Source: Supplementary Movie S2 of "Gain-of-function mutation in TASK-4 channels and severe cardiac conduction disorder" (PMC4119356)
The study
The authors sequence a patient with a severe conduction disorder and ventricular fibrillation, find a TASK-4 variant (G88R), and test wild-type and variant channels in frog oocytes, HeLa cells and HL-1 cells, a spontaneously beating cardiomyocyte line.

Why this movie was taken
It is one of three movies comparing the beating of untransfected HL-1 cells with cells transfected with EGFP-tagged wild-type TASK-4 or G88R. This one is most probably wild-type TASK-4, but the text also cites Movie S2 for G88R, so the construct is not certain. Single grey transmitted-light panel (described as bright-field; Ph2 40× objective) of a confluent dish in supplemented Claycomb medium, about a day after transfection. EGFP is not shown, so transfected cells cannot be told apart. Exposure 70 ms per picture, 14 frames per second, about 15 s in total. No clock or scale bar.

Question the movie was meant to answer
Do the cells in this dish beat, and if so how often and how regularly?

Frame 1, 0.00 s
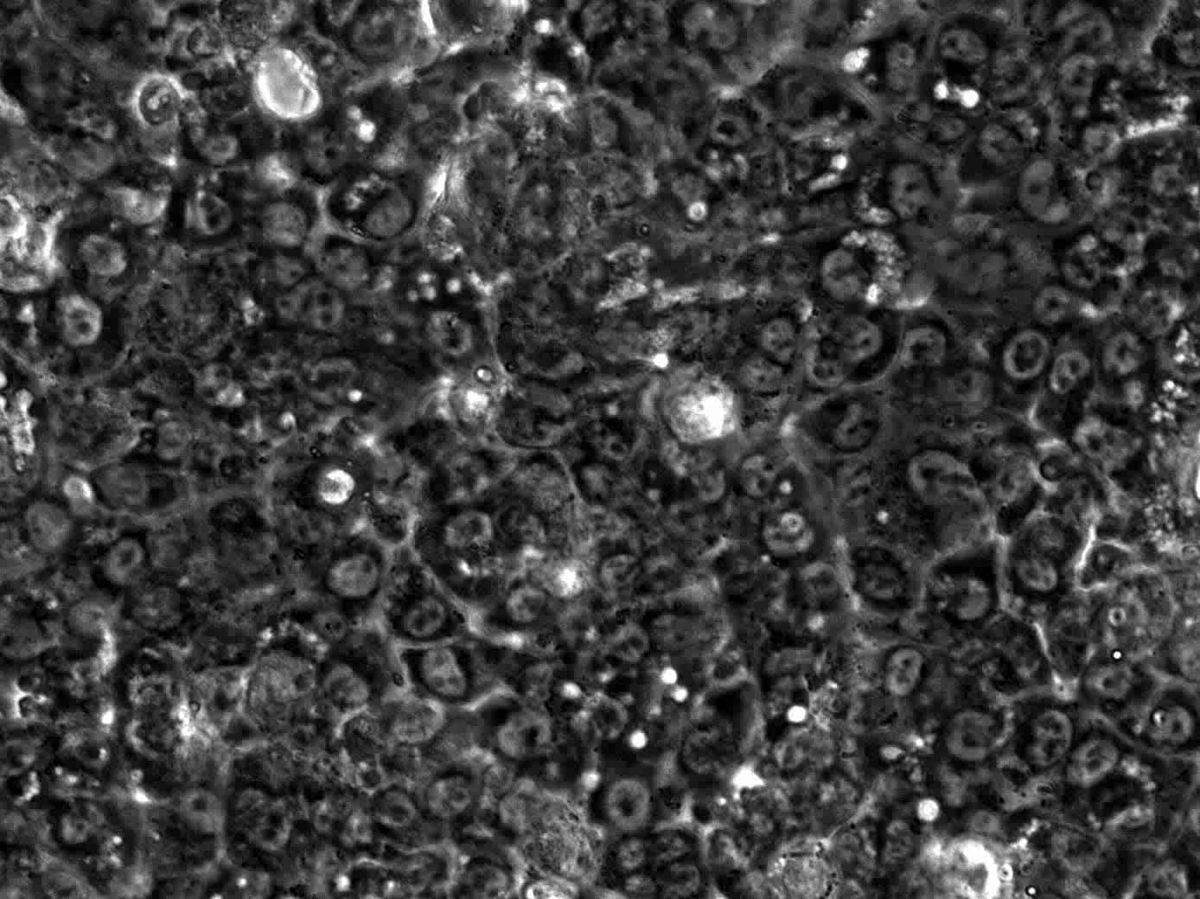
HL-1 cells, a line derived from mouse atrial cardiomyocytes, form a crowded sheet here that could work as an electrically connected tissue. Many oval nuclei with distinct nucleoli lie side by side with few gaps, and thicker cell borders stand out in phase contrast. In well-coupled HL-1 cultures, pacemaker cells depolarize slowly through inward currents, including HCN and calcium currents. They fire, and connexin gap junctions pass the action potential to their neighbours. Calcium entry then triggers calcium release from the sarcoplasmic reticulum, and the myofilaments shorten, so each beat tugs on the layer.

TASK-4 is a two-pore-domain background potassium channel. Extra outward current through it should hold the membrane nearer the potassium equilibrium potential and oppose the pacemaker depolarization, so the rate and regularity of beating give a mechanical readout of that balance. Which construct was expressed is uncertain, and the transfected cells cannot be picked out.

Most of the layer looks attached and intact. The scattered rounded, highly refractile cells are probably dying or loosely attached, perhaps partly from transfection stress, though some could be in mitosis. A single frame cannot separate rest from contraction; beating would show as brief, repeated displacement of nuclei and borders that then return to place.

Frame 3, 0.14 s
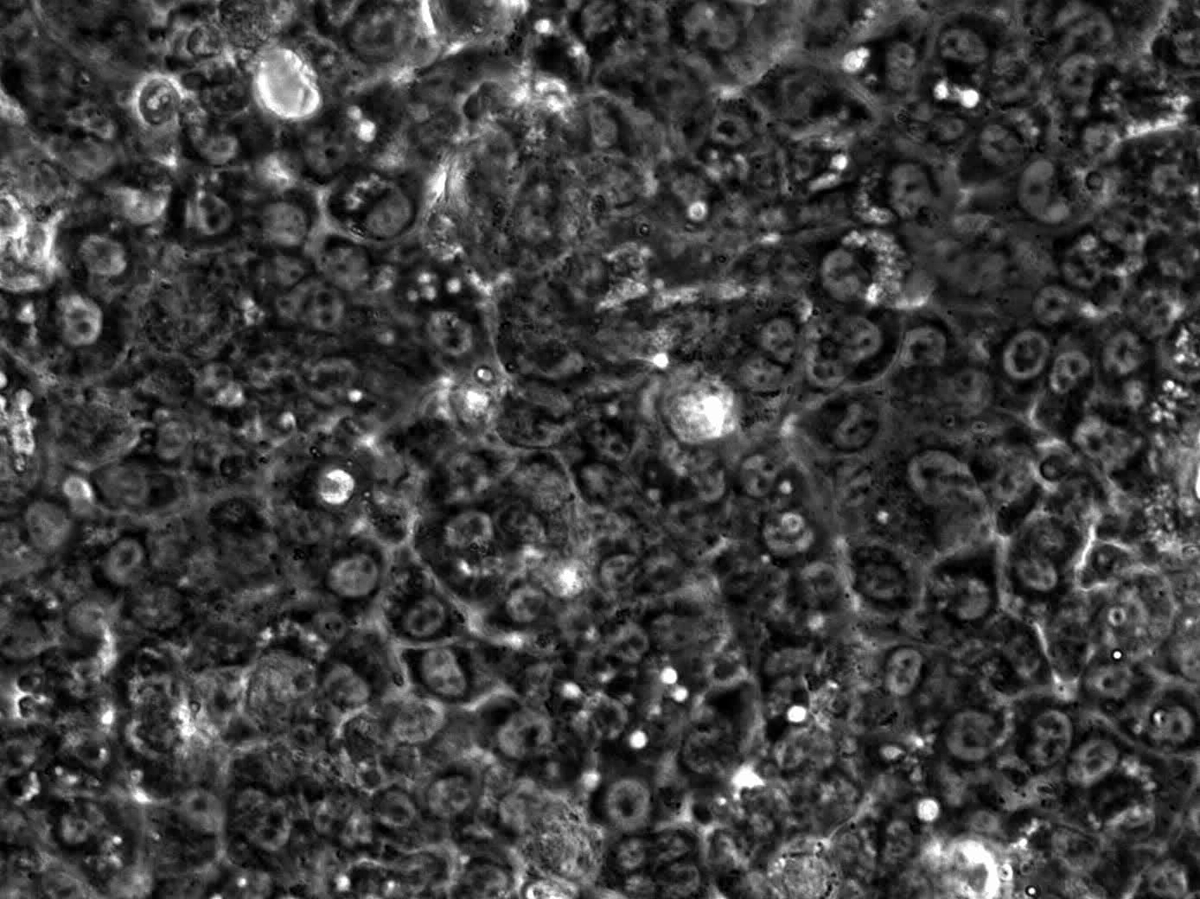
The layer stays mechanically quiet over this first seventh of a second: nuclei, cell borders and the loosely attached round cells hold their positions, with no shared tug in any direction. The simplest reading is that the myocytes are between beats, with cytosolic calcium low and the myofilaments relaxed.

The membrane need not be idle. Pacemaker cells could be drifting slowly toward threshold, with background potassium current, including any added TASK-4 current, opposing that drift, but phase contrast shows only movement and not voltage. Contraction also lags the action potential by some tens of milliseconds, so a spike late in this interval could still be mechanically silent.

A pause this short fits a normally beating culture as well as a slowed or silent one, so it says nothing yet about rate or about the construct.

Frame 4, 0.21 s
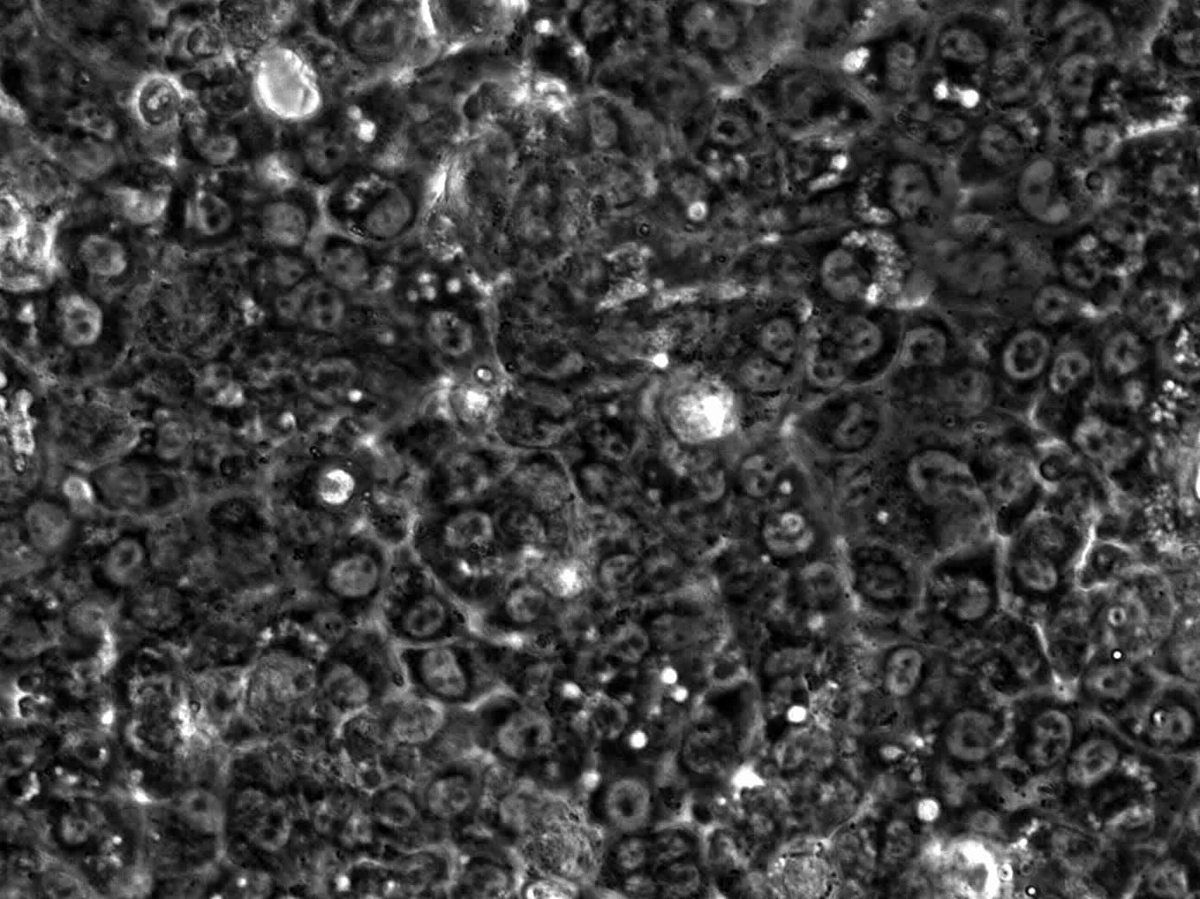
The sheet is still mechanically quiet: nuclei, shared borders and the loosely attached cells near the middle of the layer keep their positions over this 70 ms step, with no local twitch and no coordinated pull. The myofilaments therefore still appear relaxed, and the quiet now spans about 0.2 s.

This extends the earlier reading slightly. An action potential fired early in the previous interval, and conducted through this field, should probably have begun to shorten the cells by now, so the silent-spike possibility now applies mainly to the most recent tens of milliseconds. Weak contractions, or shortening held back by crowded neighbours, could still escape detection.

Spontaneously beating HL-1 cultures commonly rest for a few hundred milliseconds or longer between beats, so this pause fits ordinary diastole as well as pacemaking slowed or silenced by added potassium current. It does not yet separate them.

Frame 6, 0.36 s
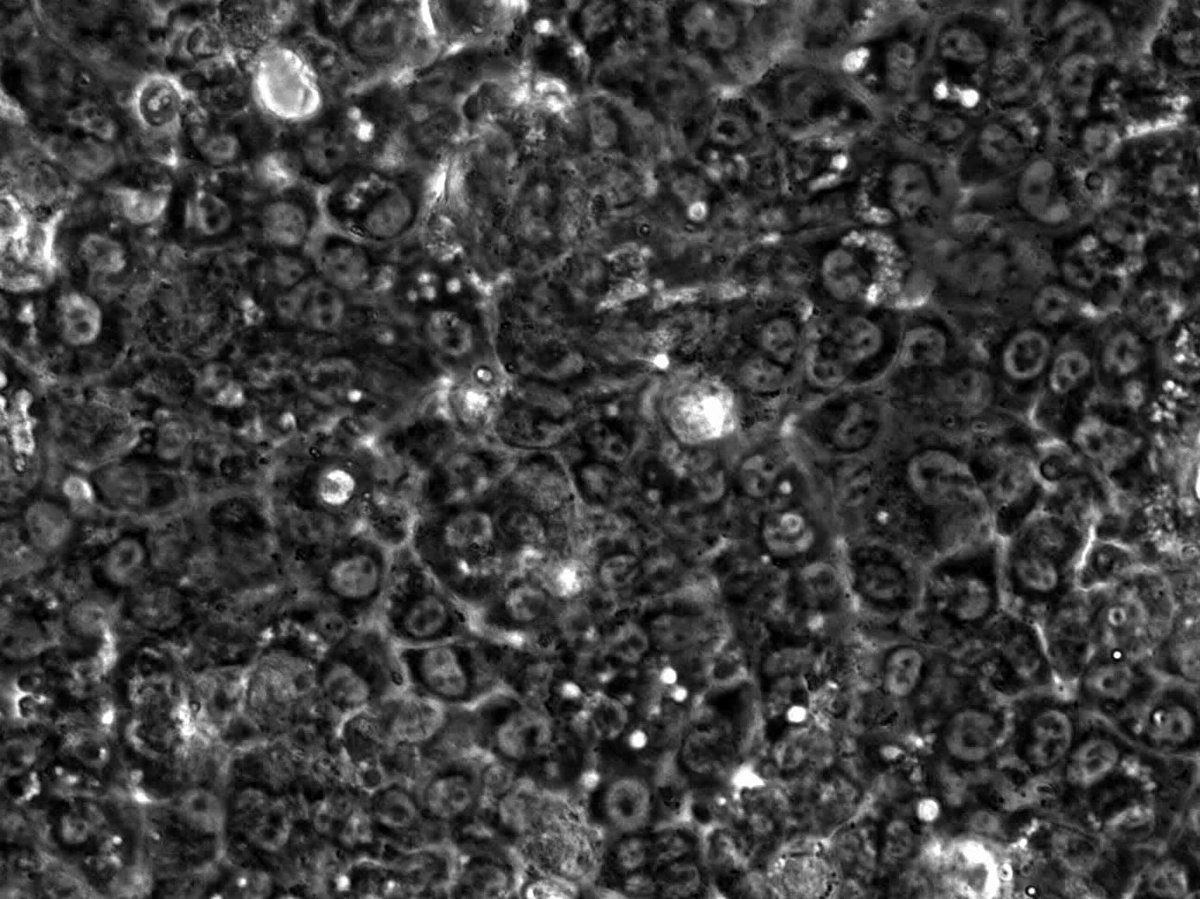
The HL-1 sheet beats. Between 0.21 and 0.29 s the crowded central cells shorten together and pull their surroundings inward: the nuclei and borders on all sides converge on the cell group around the paired nuclei, the space between the pair narrows by about 3%, and a nucleus just beside them shifts by about a twentieth of its width. Smaller groups of cells toward the upper left and at the field margins twitch in the same picture. At 0.36 s the central cells are already lengthening again, with part of the displacement remaining.

This is what a triggered twitch should look like. An action potential probably spread through these cells, cytosolic calcium rose, the myofilaments shortened within one 70 ms picture, and calcium removal is now letting the stretched neighbours pull the cells back. Voltage and calcium are not recorded, so that chain is inferred from the movement.

The attached round cells near the contracting group are carried inward with it, probably as passengers. A large rounded cell elsewhere and many cells toward the right do not move, so force is generated in patches and not evenly across the sheet. Whatever TASK-4 current is present has not silenced this dish.

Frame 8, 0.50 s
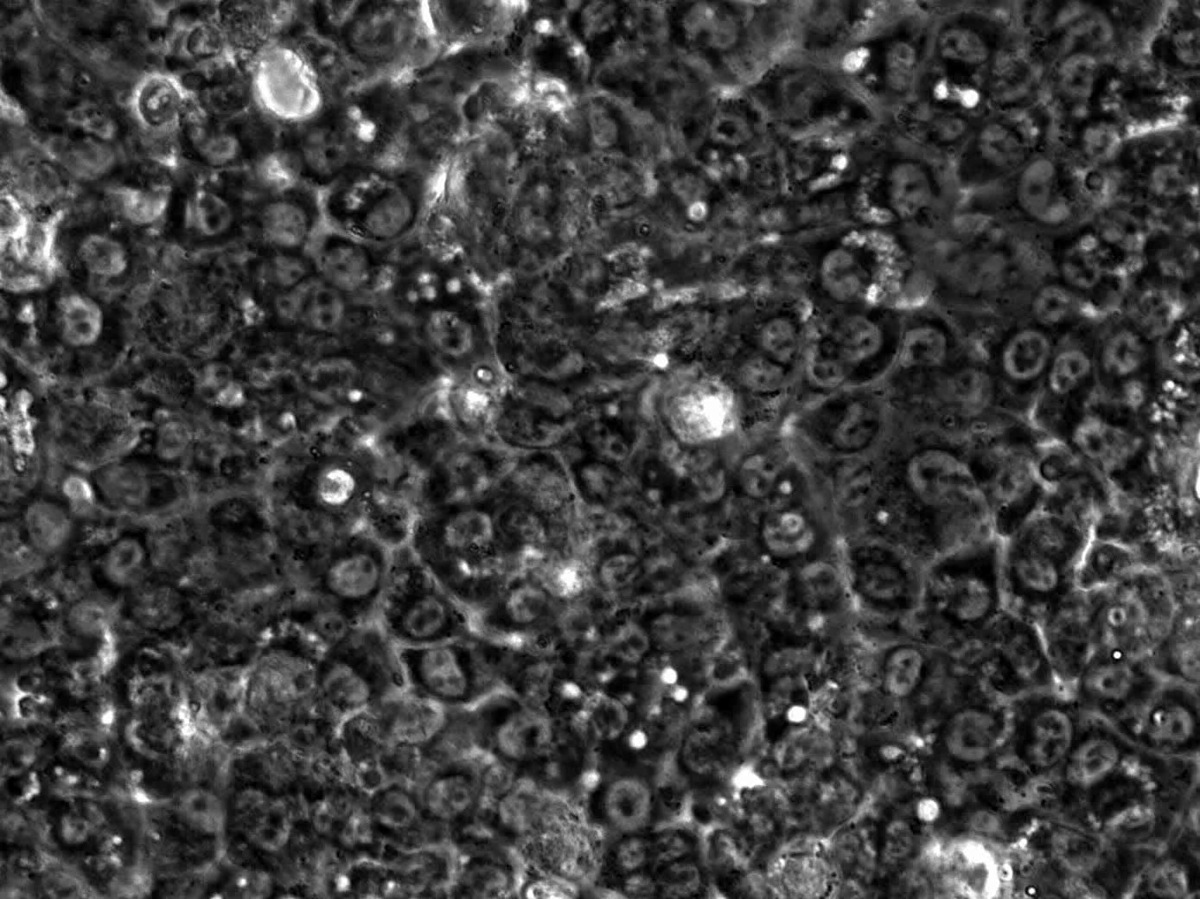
The central cells finish relaxing. By 0.43 s the nuclei, borders and attached round cells have returned to within a small fraction of their twitch displacement, and at 0.50 s they sit where they were before the beat. The myofilaments have therefore released their force, probably because the sarcoplasmic reticulum and membrane exchangers have cleared calcium from the cytosol, while stretched neighbours and adhesions pulled the cells back to length.

The whole twitch, from rest to rest, took less than about 0.2 s, and its width at half height is close to 0.1 s, a figure slightly broadened by the 70 ms exposure. The quick, complete recoil argues against contracture and against calcium overload.

The sheet is now in mechanical diastole, when pacemaker currents should be depolarizing some cell against the background potassium current. One beat gives no rate; that needs the next.

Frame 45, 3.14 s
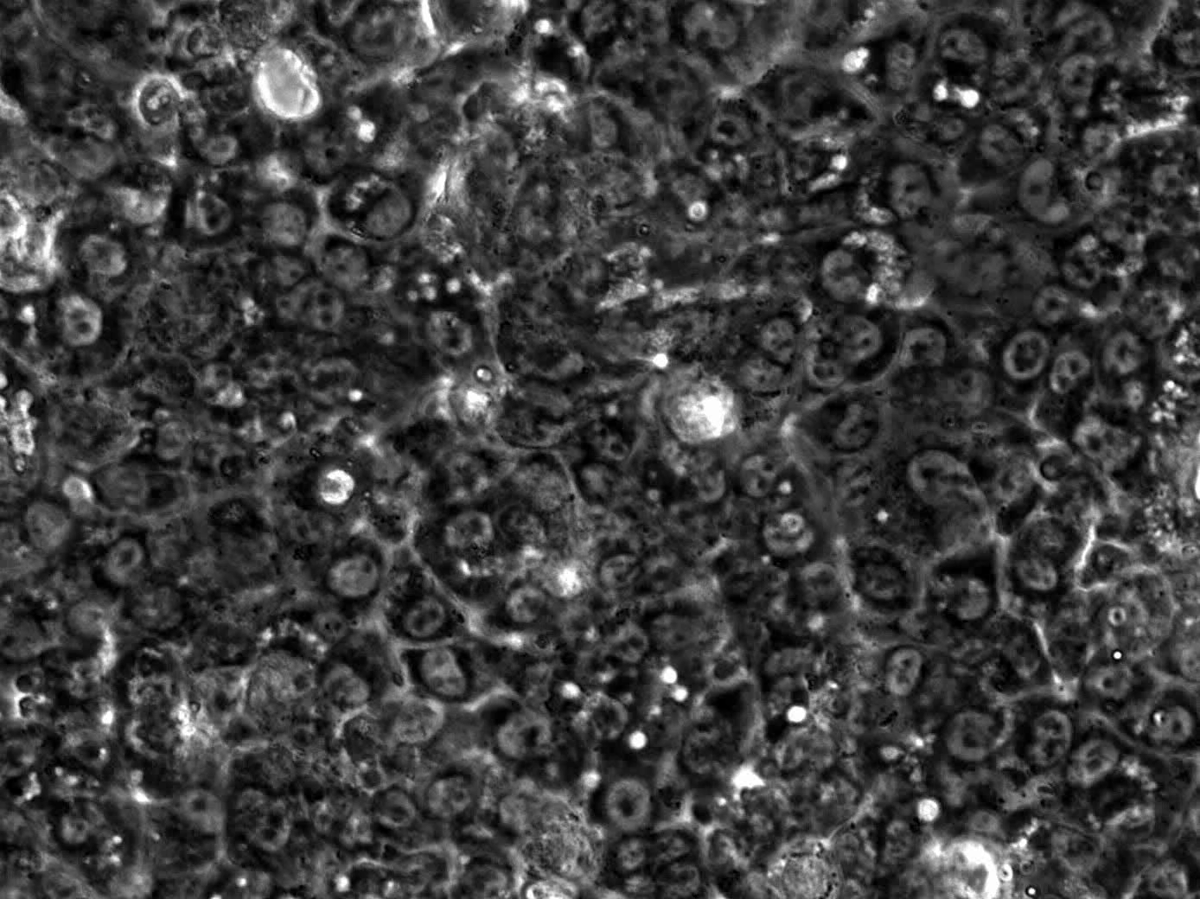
The HL-1 sheet is beating rhythmically. Five more twitches come at about 0.81, 1.32, 1.83, 2.34 and 2.85 s, each drawing the cells around the paired nuclei inward and then letting them recoil. At 3.14 s the sheet is again in diastole with its nuclei and junctions back in place.

The interval is close to 0.51 s throughout, or about 118 beats per minute, and varies by only a few milliseconds. Such even timing suggests one dominant pacemaker source, or a tightly coupled group of cells, reaching threshold after the same diastolic depolarization each time. The same cells pull in the same direction at every beat, so the contracting groups are fixed.

Stable HL-1 clones were reported to show spontaneous electrical activity of 1 to 1.5 Hz one to two days after seeding (PMC3938655), so this dish, near 2 Hz, is not slow by that standard. That does not exclude slowing by TASK-4: temperature, adrenergic drive from the medium and culture state all set the rate, and only a matched untransfected dish can show what it would have been.

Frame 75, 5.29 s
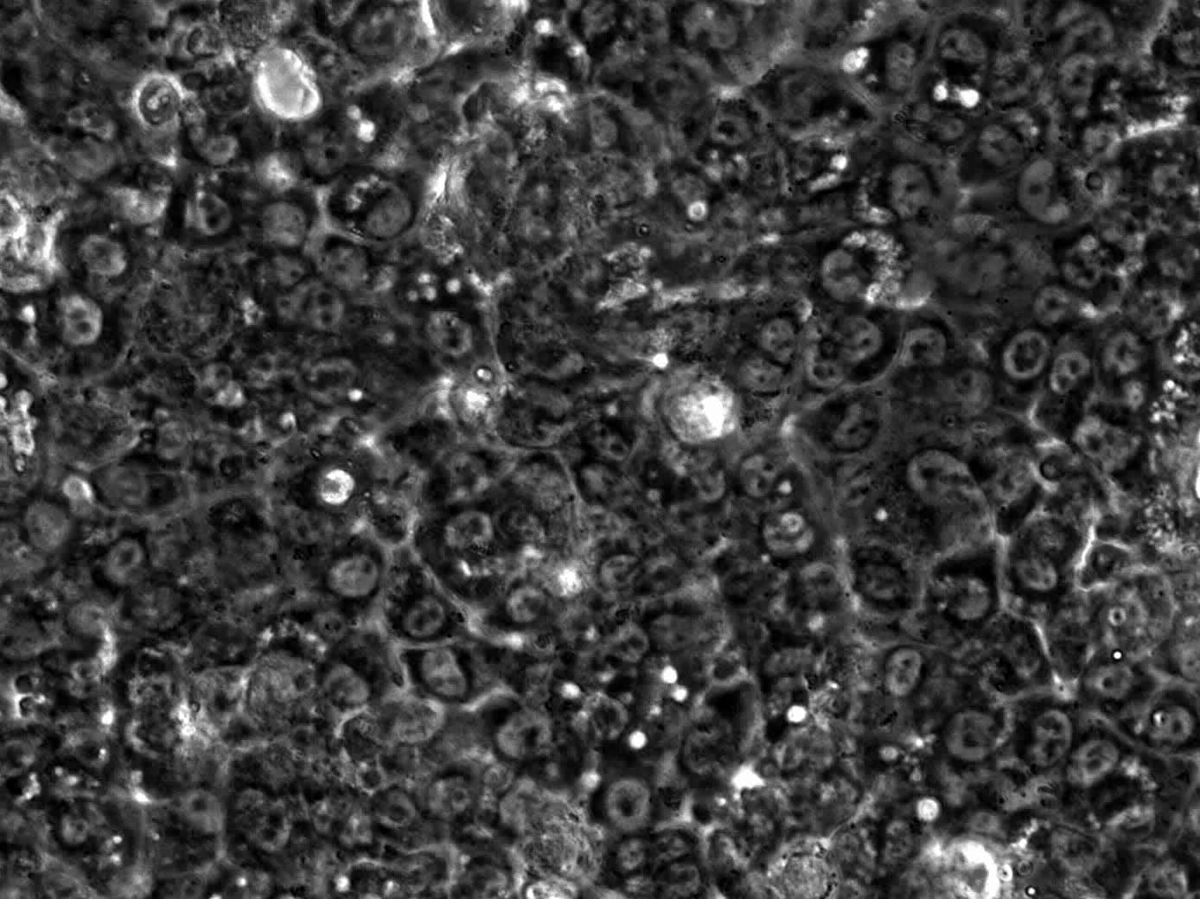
The sheet keeps its rhythm, with beats at about 3.36, 3.87, 4.38 and 4.89 s, and is at rest again at 5.29 s just before the next one. The interval stays close to 0.51 s, with no skipped or extra beat.

The central group again pulls hardest. It is not the only one: small groups toward the upper left shorten toward their own centres at every beat, while many cells lying between them and the central group barely move. Those still cells are probably either weakly contractile or held by their neighbours, yet the excitation must be reaching both sides, most simply through gap junctions in cells that conduct without pulling visibly. If transfected cells carry extra potassium current, the same junctions would let that current load their untransfected neighbours; this is a guess, since the transfected cells cannot be told apart.

A slower change starts in the vesicle-rich cell right of the upper centre, where the compact refractile body beside its nucleus begins to open out after about 4.4 s. It does not follow the beat, so it is probably membrane traffic or vacuole movement and not contraction.

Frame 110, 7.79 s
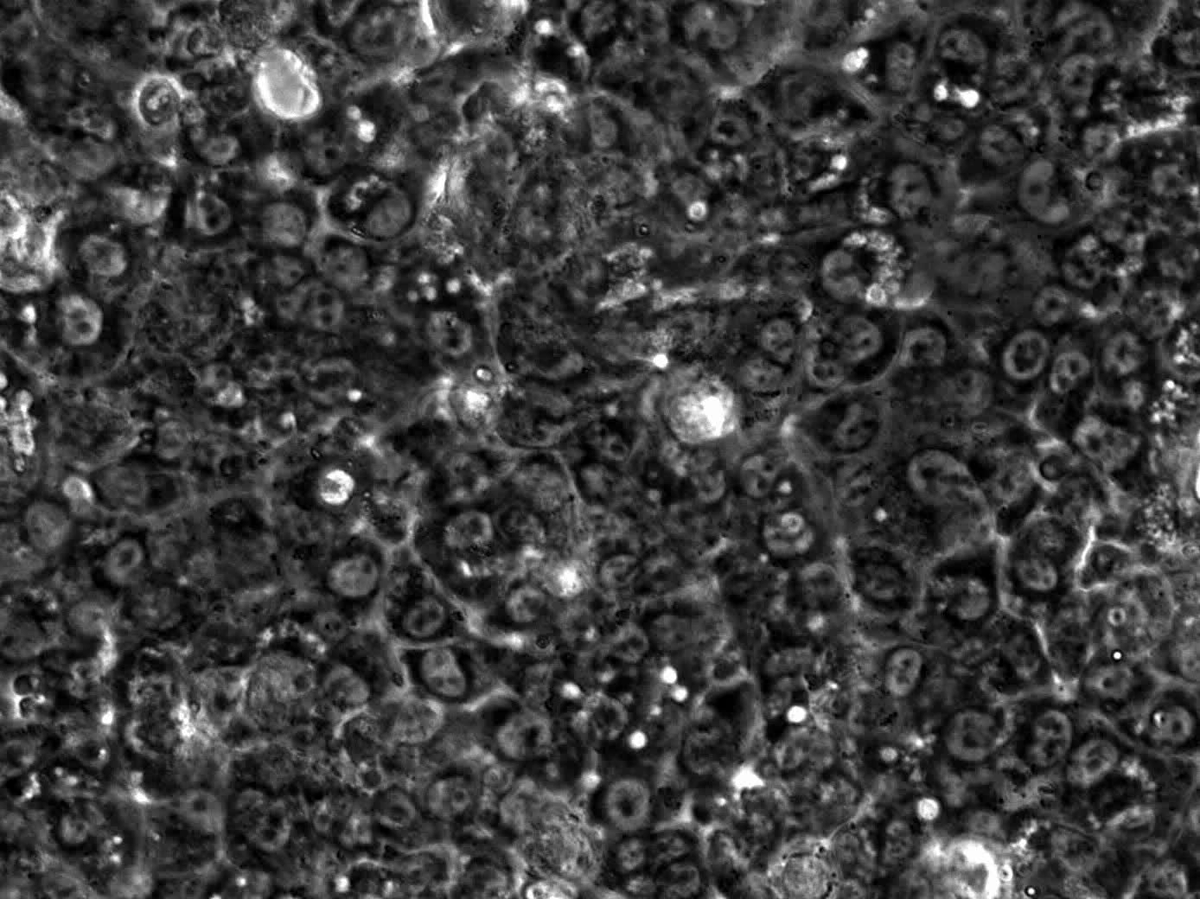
The sheet goes on beating at the same pace, at about 5.40, 5.91, 6.42, 6.93 and 7.45 s, and is relaxed again at 7.79 s. The interval is now about 0.512 s, still near 117 per minute.

The groups do not move at exactly the same instant. Taking the beats so far together, the groups toward the upper left reach half of their pull about 20 ms after the central group, a lag that is constant from beat to beat. A fixed order and a fixed delay are what conduction from cell to cell would give, with the upper-left cells excited later along a stable path. Slower excitation-contraction coupling in those cells could produce the same lag, and movement alone cannot separate the two. The central group need not hold the pacemaker, which could lie outside the field or in cells that do not pull.

In the vesicle-rich cell, the refractile body has opened by about 6.6 s into a ring around a less refractile centre and keeps that form. This change outlasts several beats, so it is a rearrangement or swelling of a vacuole and not part of a twitch.

